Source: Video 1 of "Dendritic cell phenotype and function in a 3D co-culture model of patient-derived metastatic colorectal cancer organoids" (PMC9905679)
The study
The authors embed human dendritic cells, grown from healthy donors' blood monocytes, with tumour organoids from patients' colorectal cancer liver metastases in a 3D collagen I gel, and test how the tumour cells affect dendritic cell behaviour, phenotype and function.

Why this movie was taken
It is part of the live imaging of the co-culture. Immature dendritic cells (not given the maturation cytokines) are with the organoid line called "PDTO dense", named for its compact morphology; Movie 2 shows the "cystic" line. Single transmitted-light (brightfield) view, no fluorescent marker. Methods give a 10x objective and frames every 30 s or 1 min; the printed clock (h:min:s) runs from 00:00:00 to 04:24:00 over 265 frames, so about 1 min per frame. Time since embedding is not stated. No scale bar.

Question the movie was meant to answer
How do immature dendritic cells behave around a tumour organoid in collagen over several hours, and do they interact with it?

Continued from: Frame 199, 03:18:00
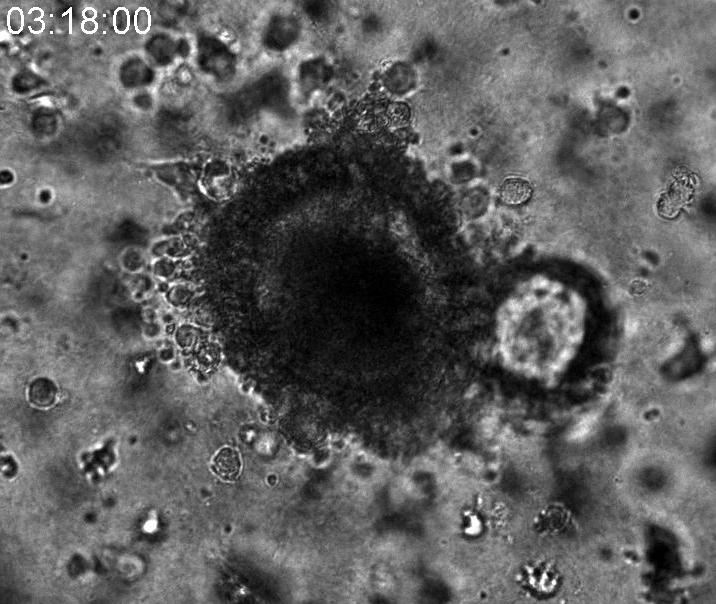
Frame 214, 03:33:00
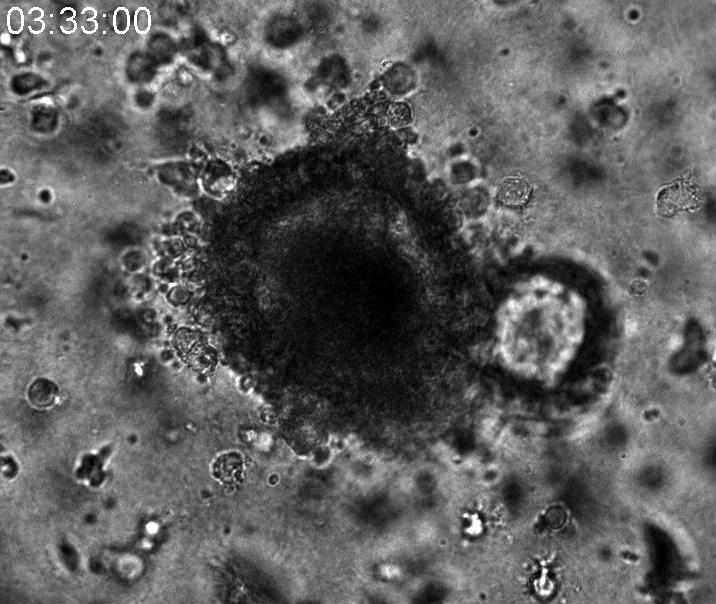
The probable dendritic cell opposite the lumen-bearing lobe pulls back part of its reach along the tumour margin, so its inward polarity is lasting but its foothold is not. The broad inner side that extended down toward the margin cells withdraws between about 200 and 206 minutes. By 213 the body is an oval beside the refractile round cell at the margin, with its thin outer process still stretched into the gel. Cortical contraction probably pulled in a weakly attached edge. This limits the case for sustained contact: the cell stays close, but that contact area was labile.

The cell that left the upper margin moves on, now about a diameter from where it emerged, with a small knob trailing on its tumour side. A compact front with a trailing tail is the usual form of amoeboid crawling, here directed away from the tumour.

Beyond the lumen, the isolated cell gives up its margin-parallel axis and broadens outward again, with a smooth lobe on the tumour side and ruffles on the far side. Below the tumour, the persistent round cell becomes coarsely knobbly by about 208 minutes. The travelling refractile body puts out a second bright spot from about 209 minutes, toward a pale, ring-like body lying farther out. The tumour keeps its form.

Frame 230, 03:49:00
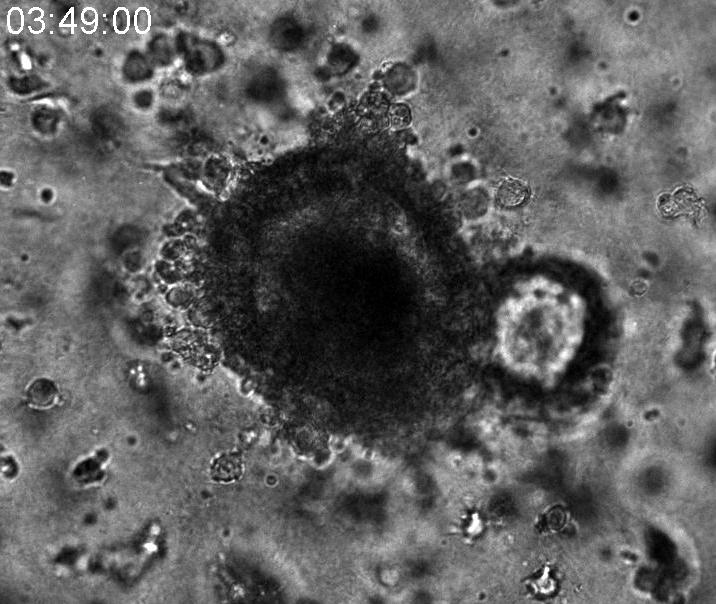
The probable dendritic cell opposite the lumen-bearing lobe reaches down along the tumour margin again, showing that it can rebuild the reach it withdrew. From about 216 to 221 minutes its oval body sharpens into a wedge with a straight lower edge, and that inner arm persists to 229, ending by the margin cells while the thin outer process stays stretched into the gel. Tension between two ends probably keeps the edge straight. Repeated reaching strengthens the case for local interaction, though overlap in depth still leaves contact unproven.

Beyond the lumen, the isolated cell draws its outer ruffles into a thin, curled process without moving its body. The gel cell above the lumen becomes angular and ruffled again. The cell that left the upper margin stretches into a bent body, then compacts, still trailing a knob toward the tumour.

Farther below the tumour, the travelling refractile body extends a dark-edged arm that meets the pale, ring-like body from about 217 to 229 minutes, so two bodies that began well apart now touch or overlap. Because the refractile one has moved and changed shape, this looks more like a living cell meeting another cell than one spreading onto inert debris, but no engulfment is visible. At the upper margin, rounded outlines replace the granular spread.

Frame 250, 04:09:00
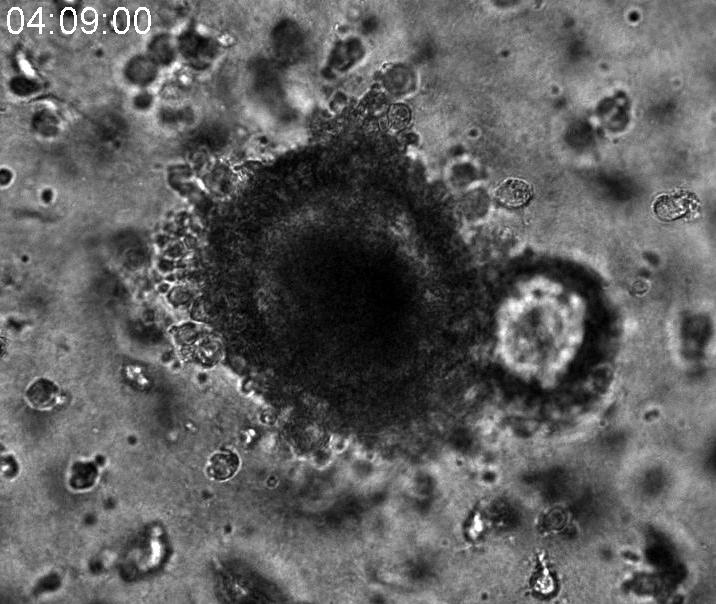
The probable dendritic cell opposite the lumen-bearing lobe draws in its outer tail and settles at the tumour margin, so this long inward polarity ends in retraction near the epithelium. The thin outer process shortens sharply within about 7 minutes, leaving a blunt wedge. The inner arm goes more slowly, and by 249 minutes the cell is compact beside the round margin cell. Release of a weak outer attachment followed by cortical contraction would fit, but brightfield still cannot prove contact.

Farther below the tumour, the refractile body and the pale, ring-like body it met now lie within one dark-edged outline, with the bright core bent into an arc around the pale one. One cell may be wrapping or engulfing the other, but simple overlap, or two cells pressed together, would look the same.

The cell that left the upper margin stretches away from the tumour with its knob behind, still crawling outward. Beyond the lumen, the isolated cell loses its curled process and rounds into an oval with ruffles outward. The coarsely granular cell at the lowest margin gives way to smoother, rounded outlines, which argues against progressive blebbing death, unless the focal depth shifted.

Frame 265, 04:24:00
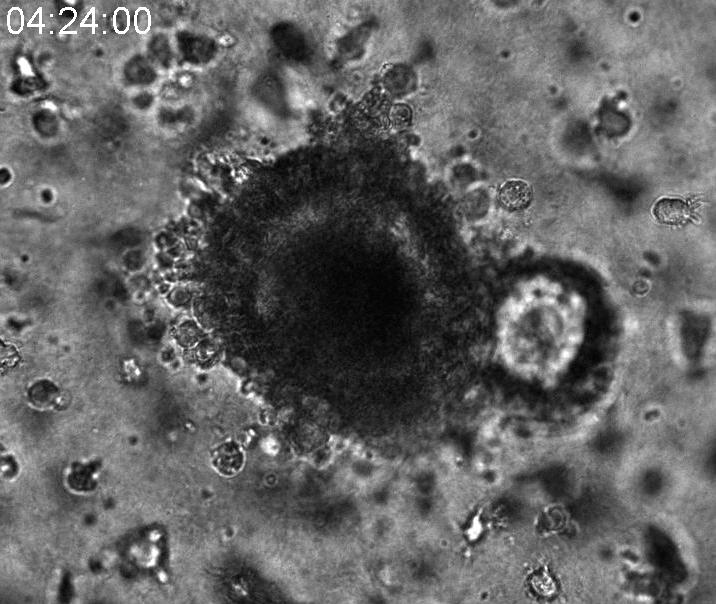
The probable dendritic cell opposite the lumen-bearing lobe moves the last short distance onto the tumour margin and stops being a separate body. It rounds up against the margin by about 254 minutes, and from 256 only refractile, ruffled outlines remain where it met the round margin cell. Probably it flattened over or squeezed between margin cells, the strongest sign yet of local interaction, but slipping out of focus would look similar, and invasion of the epithelium is not shown.

Farther below the tumour, the merged body contracts into a triangle while its bright core breaks into spots, one of which protrudes at a corner from about 261 minutes. An object coming out as well as others lying within gives no added support for uptake.

The cell that left the upper margin is nearly two diameters from where it emerged, angular, with its tail still toward the tumour. Beyond the lumen, the isolated cell turns its ruffles into finger-like spikes facing away from the tumour. At the upper margin, granular material spreads again between rounded cells. Across the movie, some cells probed without moving while others travelled about two to three diameters, in both directions, and the tumour kept its form.

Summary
Single cells in collagen, many probably immature dendritic cells, used a constantly remodelling cortex to probe the gel around a compact tumour organoid. Veils, fingers and blebs formed and retracted within minutes, probably through alternating actin assembly and contraction. Many cells stayed put: the isolated frilled cell beyond the lumen-bearing lobe changed shape for 264 minutes and shifted less than a cell diameter.

Others crawled steadily, in both directions. Opposite the lumen, a frilled cell reached toward the tumour at 75–82 minutes, withdrew, shifted inward by 112, first met the margin outline at about 145–151, formed a wedge there by 184 and lost its separate outline from 256, nearly two diameters from its start. On the same side, a blebbing cell went nearly two diameters away from the tumour by 96 minutes and left the view, and a cell below it moved outward throughout, about three diameters in all. A rounded cell emerged at the upper margin at about 153–161 minutes and crawled off with its tail toward the tumour, nearly two diameters by the end.

Rounded cells or bodies at the margin regrouped repeatedly. The tumour epithelium kept its overall form, so no breakdown or invasion is evident.

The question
Partly. The movie clearly shows probable dendritic cells that are alive and probing continually, some in place (compare the isolated cell at 00:00, 01:08, 02:08, 03:18 and 04:24) and some travelling two to three diameters in hours. For interaction, one cell gives the best evidence: separate at 02:08, wedged at the margin at 03:18, merged with its outlines at 04:24. Local contact is likely, but overlap in depth or slipping out of focus could look similar. In other work, human immature dendritic cells do enter tumour spheroids (PMC5936769). Attraction is not supported, because at least three cells moved away while one moved in. Uptake is not shown here, although the paper's supplement describes a flow-cytometry assay in which cells positive for both the dendritic-cell and tumour dyes appear. Without a marker, cell identity is inferred; without a tumour-free control, any tumour effect is unknown.

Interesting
First, protrusion and travel are separable. The isolated cell kept a smooth side toward the tumour and ruffles mostly outward from about 85 minutes, yet hardly moved, while less ruffled cells crawled. In other work, myosin IIA at the front of immature dendritic cells slows locomotion and promotes antigen capture (PMC4491822), so this cell may be sampling; poor adhesion or tight collagen pores could also hold it. I am confident of the behaviour, not the cause. Tracking labelled cells in 3D, with and without tumour, across collagen densities and with myosin II or Arp2/3 inhibitors would separate these.

Second, refractile bodies that look like debris move. One crept about a diameter toward the tumour by 96 minutes, turned back, met a pale, ring-like body at about 217–229 and lay within one outline with it by 249. Another was surrounded by a ruffled outline at the lowest margin from about 98 minutes and moved off into the gel after about 141. They may be cells seen out of focus, or material carried by cells; my confidence that they move is high, that either shows phagocytosis low. Labelled tumour cells, a pH-sensitive dye and confocal sections would test uptake.

Third, the lumen's contents changed from broad bright patches at 00:00 to a beaded rim at 04:24; the rim brightened by about a tenth while the centre, already darker, barely changed. Shed cells or mucus may be rearranging, though a focus shift is possible; my confidence is low. Z-stacks with mucin and cell-death stains would tell.

